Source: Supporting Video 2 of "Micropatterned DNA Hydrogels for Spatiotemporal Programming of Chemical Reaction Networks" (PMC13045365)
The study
The authors print arrays of DNA-carrying hydrogel posts (about 200 µm wide, 310 µm spacing) in microfluidic channels as artificial cell-like units, and test how their arrangement affects DNA strand displacement reactions. There are no living cells.

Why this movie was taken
It tests two post types in one channel. Catalyst posts (left, under the yellow bar) carry no dye. Reporter posts (right, red bar) carry a dye that is quenched at the start; a strand called Output can remove the quencher. Substrate (0.1 µM) and Fuel (0.2 µM) are added throughout the channel; with Catalyst they are designed to yield Output. Top: widefield fluorescence, initial frame subtracted, brighter colours meaning more signal; the last five Reporter columns are cropped off. The yellow line marks the cross-section used for the kymograph below (distance 0 to 5.5 mm, time 0 to 20 h downward). The kymograph is already complete in the first frame; its yellow line appears to mark the current time. Printed clock: 10 to 1200 min.

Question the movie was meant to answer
How does Reporter fluorescence change over time and position along the array?

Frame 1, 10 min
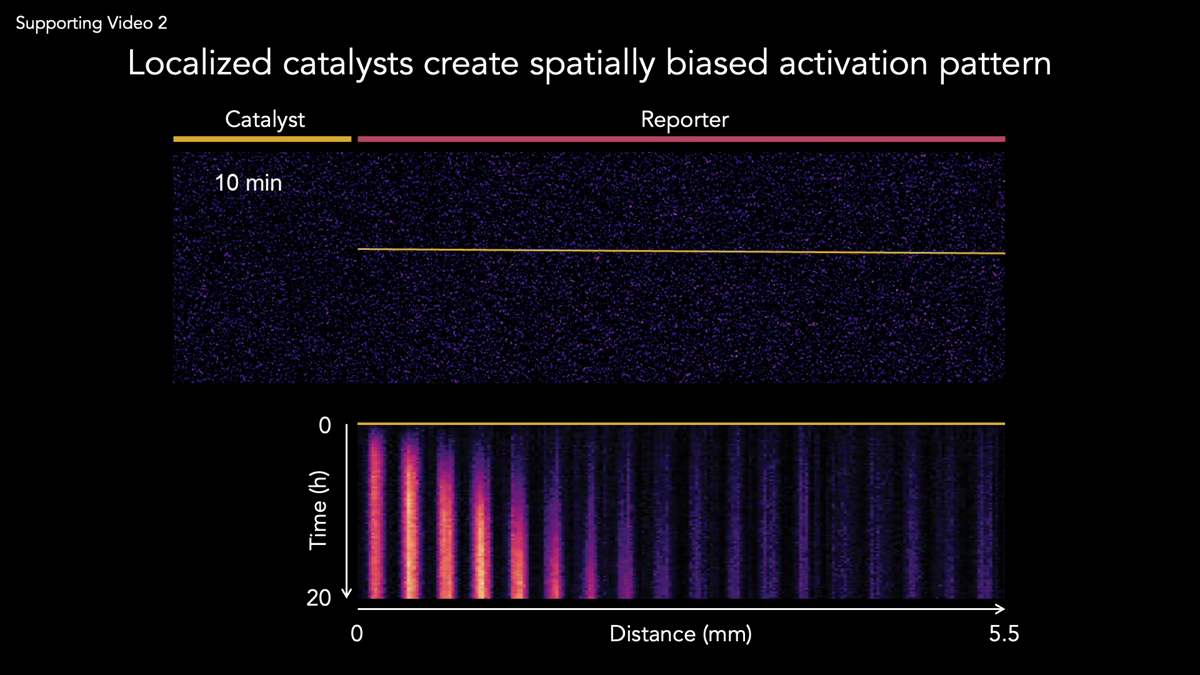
The system is a cell-free signalling tissue: DNA-carrying hydrogel posts act as sender and receiver "cells" that communicate through diffusing strands. Catalyst posts are the senders. In catalytic strand displacement circuits generally, Catalyst binds an exposed toehold on Substrate and releases Output, then Fuel displaces Catalyst so that it can work again; one anchored strand can thus release many Outputs. Reporter posts are the receivers, where Output displaces the quencher strand and the dye lights up. Because captured Output is no longer free to travel, each Reporter column should also act as a sink, shielding those behind it. Substrate and Fuel are supplied everywhere, so the experiment asks whether confining Catalyst to one end is enough to impose position on the response.

At 10 min the Reporters are still essentially quenched: the array shows only speckled noise, with no post standing out, even beside the Catalyst region. With the initial frame subtracted, this means no detectable gain in unquenched dye, not zero dye. The delay is plausible, since a short strand probably needs several minutes to diffuse one post spacing, after Substrate has entered the gel and reacted. The kymograph's bright bands near the Catalyst boundary belong to later hours; its time marker is still at the start.

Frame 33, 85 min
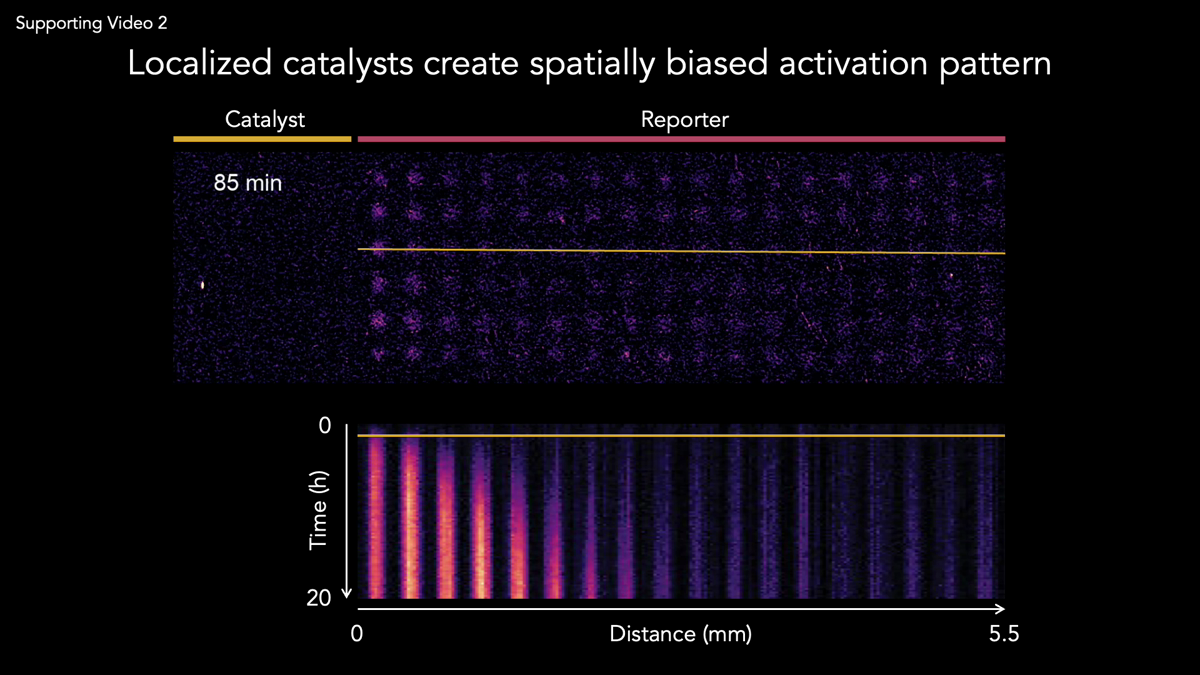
Two processes now seem to be lighting the Reporters: a weak activation everywhere and a stronger one driven by the Catalyst. By about 35 min, faint signal appears in posts along the whole array with little bias. By about 55 min the two columns nearest the Catalyst begin to pull ahead, and by 85 min they are about twice as bright as the distant posts. The third column has just started to separate, and the distant posts are still brightening together.

The bias fits Output leaving the Catalyst posts and being captured first by their nearest neighbours. The array-wide rise does not fit that route: a short strand in a comparable gel diffuses at about 60 µm² per second (PMC9399693), so roughly half a millimetre in half an hour, not 5 mm. More likely, Catalyst-independent leak between Substrate and Fuel, or traces of free Output in the supplied mix, unquenches dye locally; similar background is reported in another entropy-driven amplifier (PMC13638220). Change in focus or illumination acting on residual dye could contribute. The Catalyst region stays dark, as expected for posts without dye, so it cannot separate these explanations.

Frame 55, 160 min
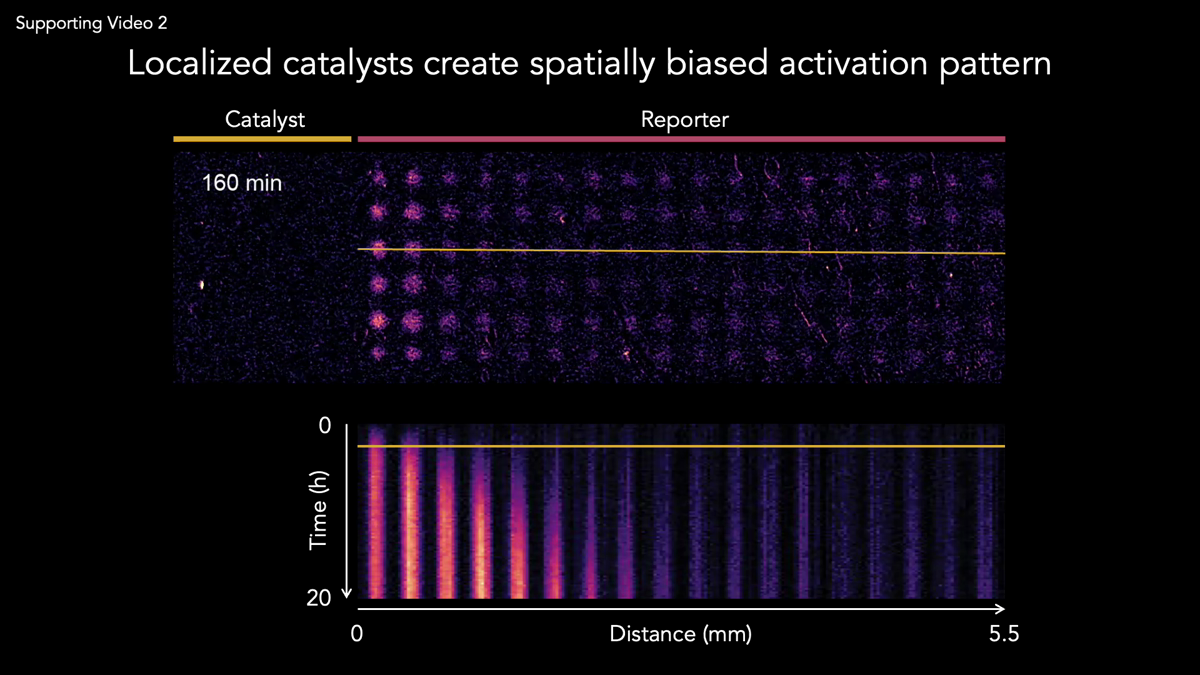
The Catalyst posts are still supplying Output, and the receivers closest to them are capturing most of it. From 85 to 160 min the first two Reporter columns brighten steadily with no sign of levelling off, so they still hold quenched dye. The third gains clearly less, but now stands above the fourth, which is itself only slightly ahead of the posts beyond.

This sharpens the earlier split between two processes. The array-wide signal keeps rising, but several times more slowly than in the first hour, while the Catalyst-side signal grows at full speed. A limited early source, such as traces of free Output or faulty Substrate complexes, could give the initial burst, with a slow continuing leak between Substrate and Fuel beneath it. An optical drift remains possible.

The first two columns rise almost together, so the first is not a perfect sink: some Output probably slips through the gaps between posts or escapes before binding. The drop at the third column suggests that the two together intercept most of it. Continued release fits Fuel recycling Catalyst, but brightness alone does not show turnover.

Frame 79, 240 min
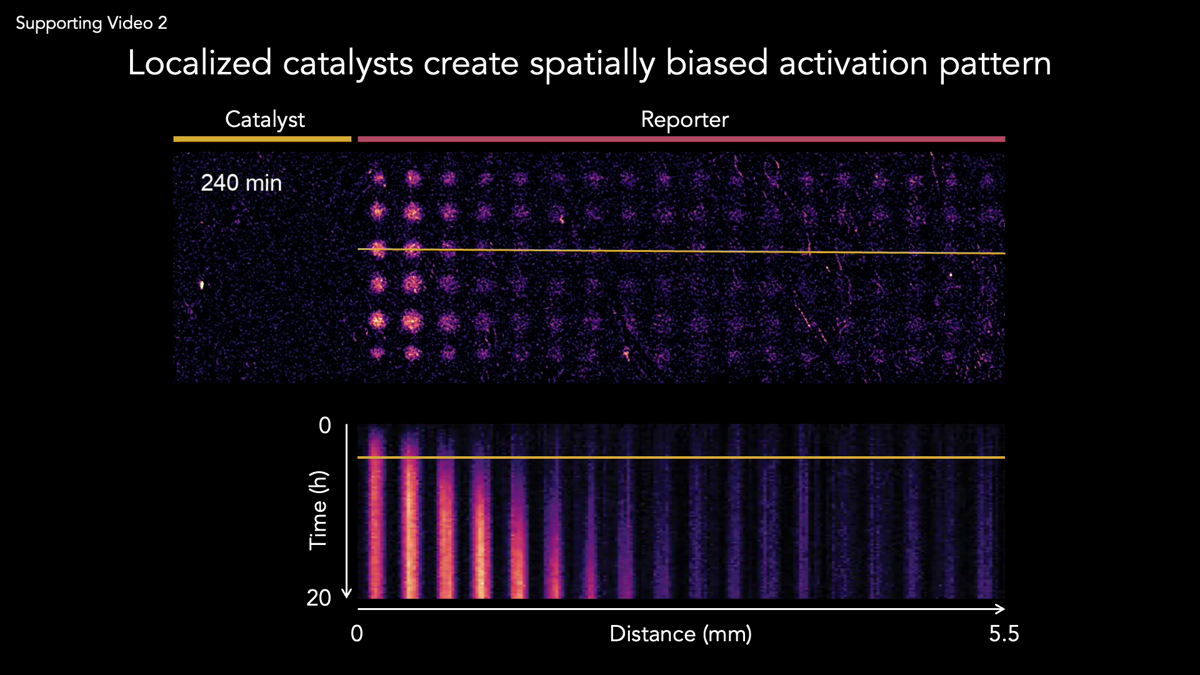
The Catalyst-driven signal is reaching deeper into the receiver array. Between 160 and 240 min the first two Reporter columns keep gaining unquenched dye, the first now more gradually; the third stands well above the fourth, and the fourth is now distinct from the posts beyond. Output therefore affects mainly about the first millimetre of Reporters.

The likely cause is a sink that is filling: as quenched Reporter is used up in the near posts, fewer binding sites remain and more Output passes to the next column. Advance would then be set by Reporter capacity and Output supply, and be much slower than free diffusion. A growing supply of Output could also lift the farther columns without any saturation.

The second column overtook the first at about 190 min, although it lies farther from the Catalyst. First-column posts are somewhat smaller, so they may simply hold less Reporter; that would qualify my earlier view that slippage through gaps explains their similar rise. The distant posts are still brightening together, slowly and without a gradient away from the Catalyst, as a weak ongoing leak would predict.

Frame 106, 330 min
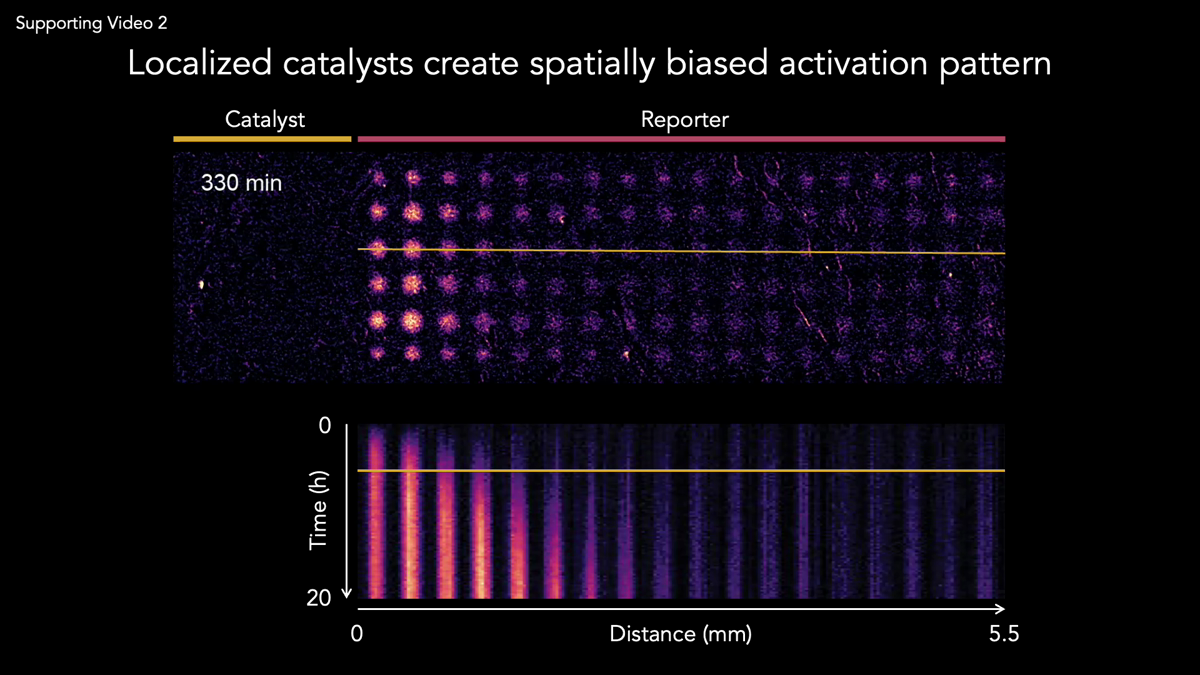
The nearest receivers now seem to be running low on quenched Reporter, so more of the Catalyst-derived Output is free to pass to the columns behind. From 240 to 330 min the first Reporter column gains only about a tenth, while the second keeps brightening and clearly leads it. The third rises steadily, the fourth reaches about twice the brightness of the distant posts, and the fifth begins to stand out.

This order favours the filling-sink explanation. A growing Output supply alone should also have kept lifting the first column, unless its Reporter were nearly spent. Falling supply is unlikely to explain its levelling, since columns farther from the Catalyst are still gaining. That the first column levels off below the second fits my earlier guess that its smaller posts hold less Reporter, though brightness does not measure the quenched Reporter left.

Posts well beyond the fifth column rise only slowly and almost equally. Upstream capture therefore still shields them from Catalyst-derived Output, while a slow local leak probably keeps unquenching a little dye there.

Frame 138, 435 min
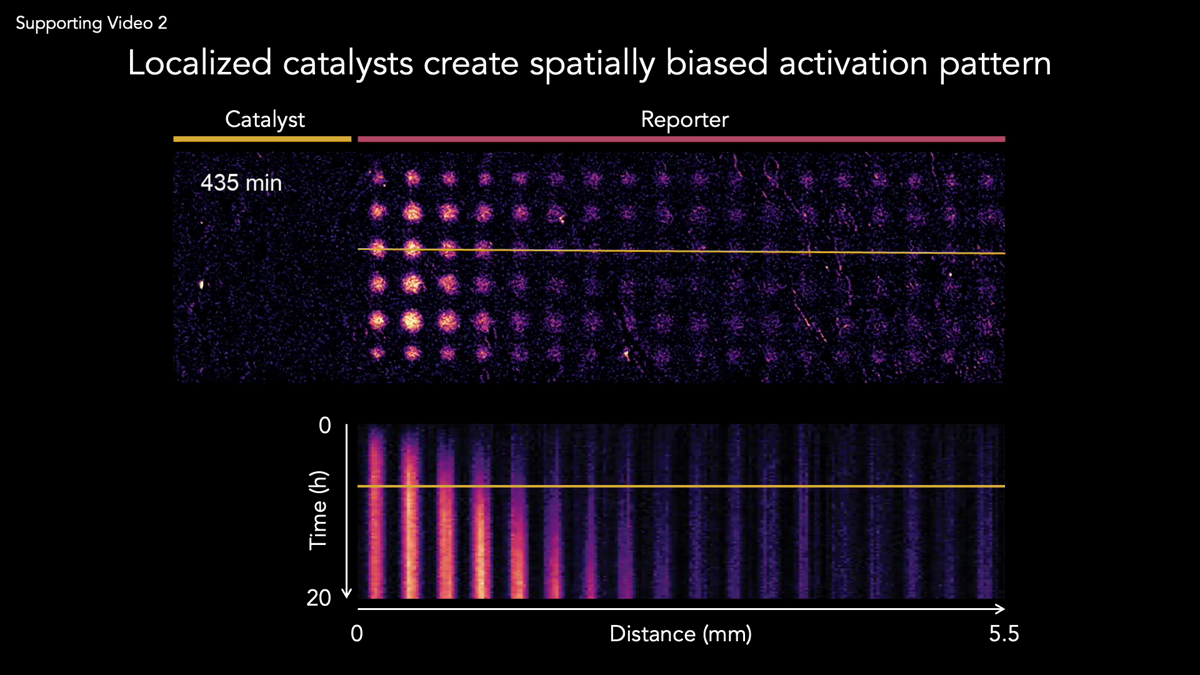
The activation front has moved on by about one more column, as the nearest receivers fill and pass Output outward. Between 330 and 435 min the first Reporter column gains only about 5%, and the second slows too, so both are probably nearing the end of their quenched Reporter. The third draws level with the first, the fourth keeps rising, the fifth now stands out clearly, and the sixth begins to lift above the dim posts beyond.

The second, third and fourth columns reached the same brightness above the distant posts at about 150, 280 and 420 min, so the front takes a little over two hours per column, whereas a short free strand would probably diffuse one post spacing in about ten minutes. Capture therefore seems to set the pace. The front is graded over several columns, so posts start receiving Output before those upstream are full.

The continued advance means Output is still arriving. Recycled Catalyst could sustain this, but each Output consumes one Substrate, so Substrate supply may eventually limit it. Farther posts creep up only slowly and together, so shielding persists above a weak background.

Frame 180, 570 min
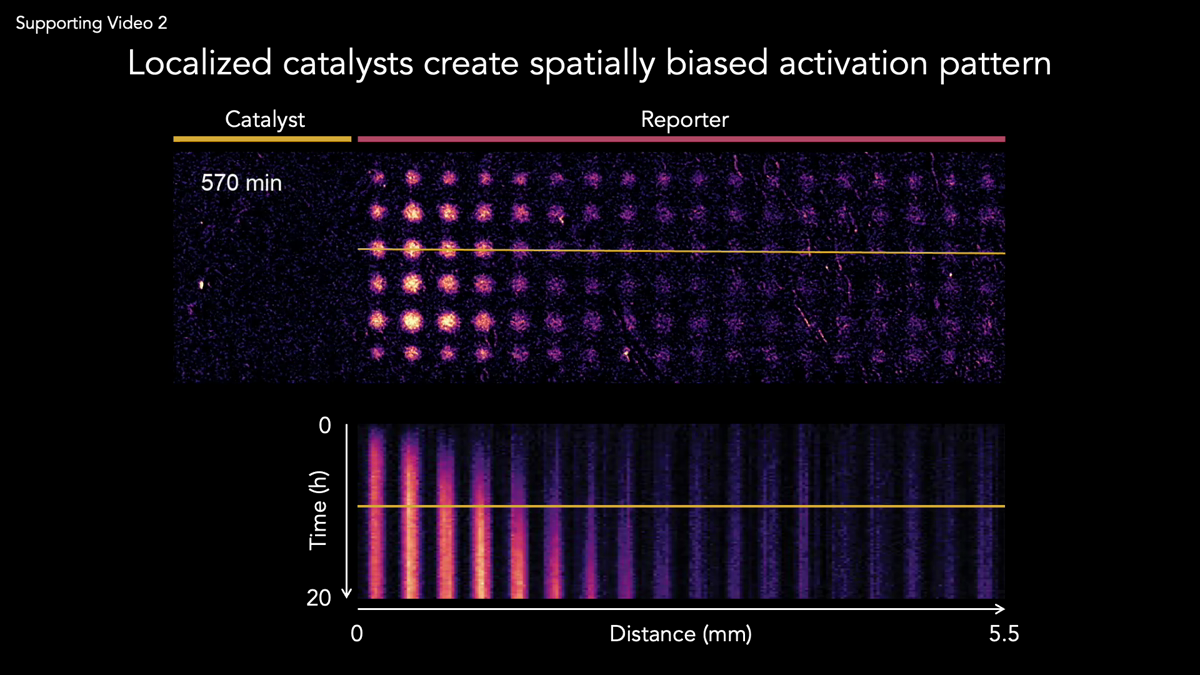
The receivers are still handing Output outward, but they are collecting it more slowly. Between 435 and 570 min the first Reporter column gains nothing, and the second is close to level. The third brightens well past the first, the fourth approaches the first, the fifth stands out clearly, and the sixth is now distinct, with the seventh beginning to lift.

The Catalyst-driven signal summed over the near columns now grows roughly a third more slowly than at 160 to 330 min. A falling rate is expected if Output must diffuse across a widening zone of filled posts, because its gradient becomes shallower. Depletion of Substrate around the Catalyst would also lower it, and brightness cannot separate the two.

Outer-row posts are smaller, about 120 µm across in their bright part against 150 µm in interior rows, and stay dimmer even in the plateaued columns. That supports the idea that Reporter content sets each post's ceiling. Distant posts still gain a little, all to a similar extent, which looks like continuing leak rather than Output escaping from the front.

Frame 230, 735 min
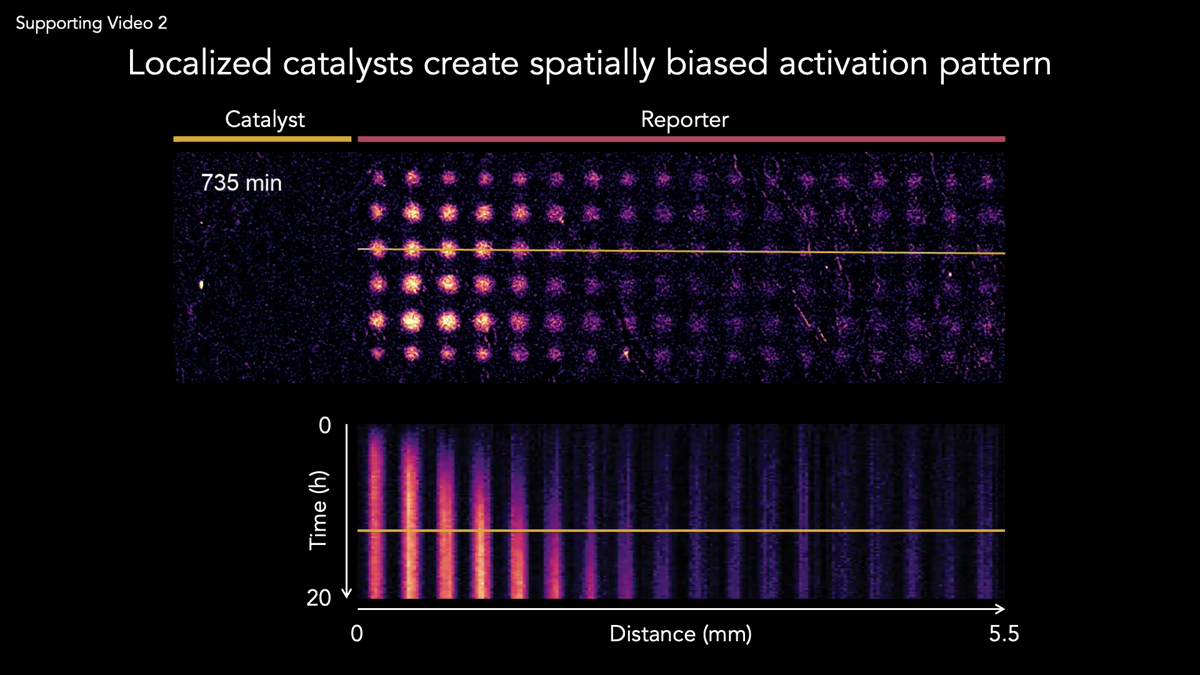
The handover of Output from filled receivers to unfilled ones continues, with the active zone now centred on about the fourth to sixth Reporter columns. From 570 to 735 min the first two columns stay level, so they remain probably close to spent. The third gains only modestly and nears its ceiling, while the fourth brightens past the first. The fifth and sixth keep rising, the seventh now stands out, and the eighth begins to lift.

The fifth column reached the brightness used earlier to time the front at about 600 min, some three hours after the fourth, against a little over two hours for each earlier step. The front is therefore slowing. This fits Output crossing an ever-wider filled zone: in diffusion fed by a steady source with saturable capture, a front slows so that distance grows roughly as the square root of time. Falling Substrate supply could give a similar slowing.

Strong Output-driven activation is still confined to roughly the first 2 mm. The far posts keep their slow, even gain while the filled columns stay flat. A general increase in illumination should have raised the filled columns too, so a slow local leak is the better explanation.

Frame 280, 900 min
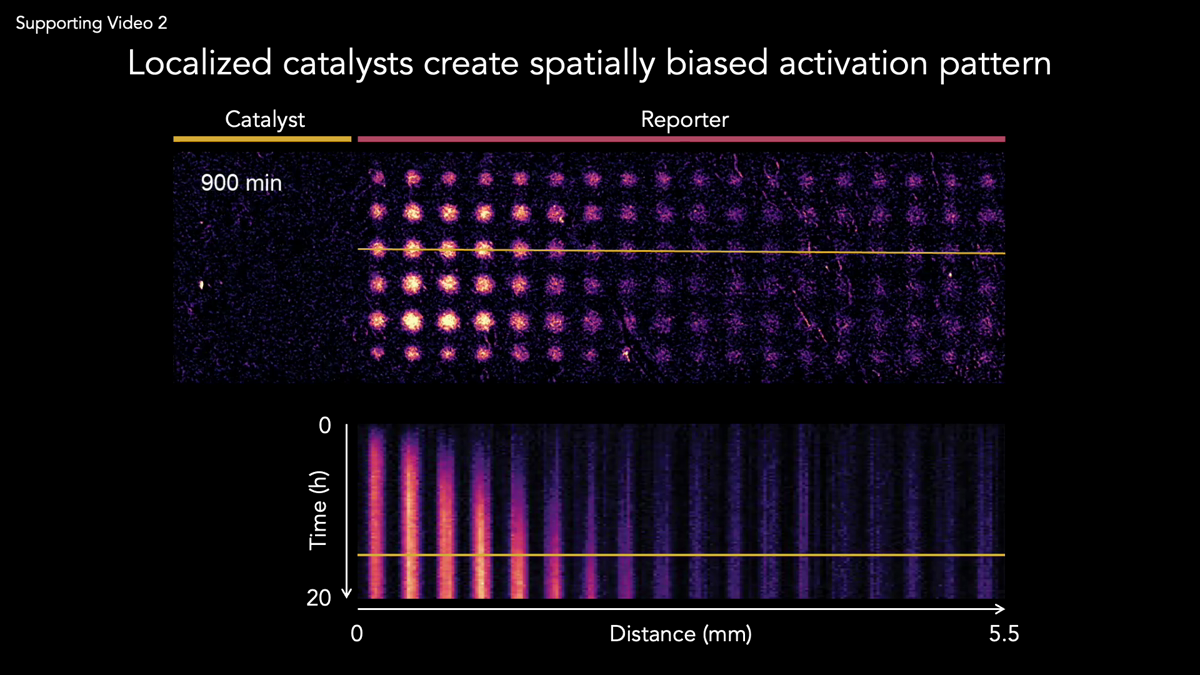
Output is still being passed outward, and the active zone has moved to about the fifth to seventh Reporter columns. From 735 to 900 min the first two columns stay level and the third barely changes, so most of their Reporter is probably spent. The fourth gains modestly and nears the third, the fifth passes the first, the sixth keeps brightening, and the seventh now stands out in most rows. The eighth is clearly lifting and the ninth is only starting to.

The sixth column took about 200 min to reach the brightness that timed the fifth, so the slowing continues. It shows Output is still available, though not that its production is undiminished.

One outer row outshines several interior neighbours at the seventh to ninth posts, but its distant posts are brighter too, so only part of this lead reflects Output from the Catalyst. Smaller edge posts could fill sooner, or the post-free margin could let Output pass fewer sinks; the opposite outer row shows no matching lead, which weakens both ideas. Far posts continue their slow shared rise.

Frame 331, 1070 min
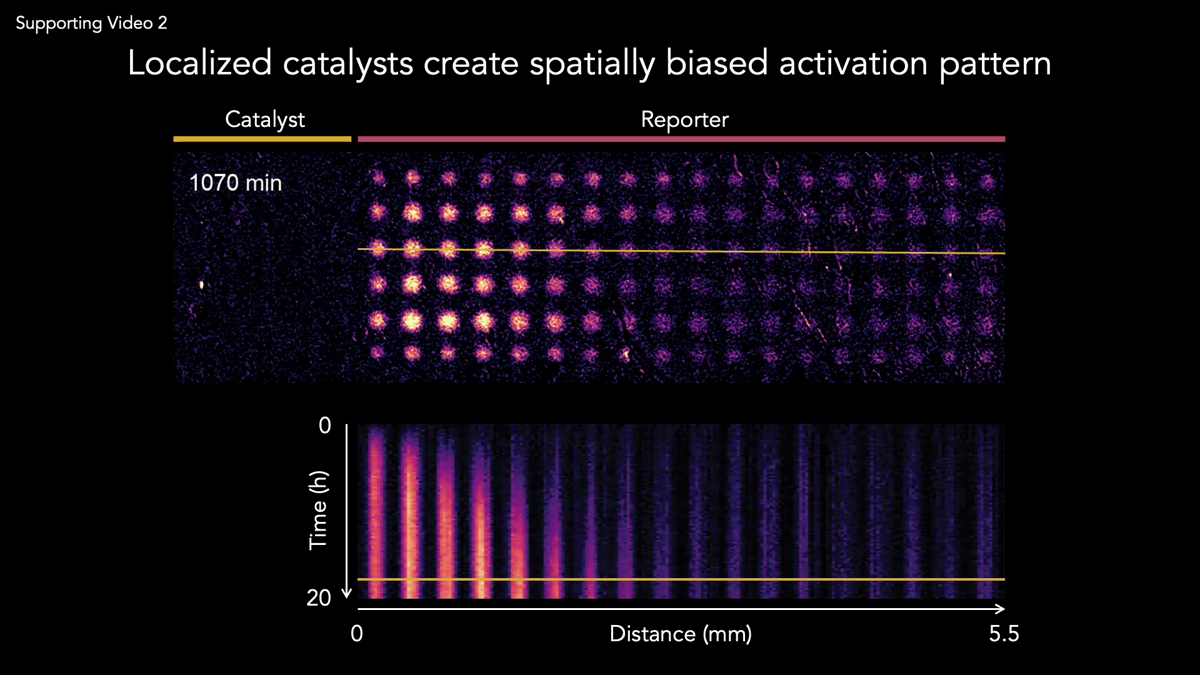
The Catalyst-side response is still moving outward, now by filling posts at its edge while those behind stay full. From 900 to 1070 min the first three Reporter columns stay level and the fourth is nearly so, consistent with little quenched Reporter being left in them. The fifth approaches their brightness, the sixth and seventh keep gaining, and the eighth and, more faintly, the ninth stand above the dim posts beyond.

The seventh column needed about four and a half hours to reach the brightness that timed the sixth, the longest step so far. The kymograph row agrees: at one fixed brightness, successive bands from the third to the seventh column follow at about 1.5, 2.5, 4 and 4 h. The front's distance now fits the square root of time better than a straight line, as expected if Output must cross a widening filled zone, though dwindling Substrate or Fuel could contribute.

The filled columns do not visibly dim, so bleaching is minor and captured Output is either held or replaced by free Output around it. Distant posts remain shielded from the front but still brighten slightly, so their leak has not run out.

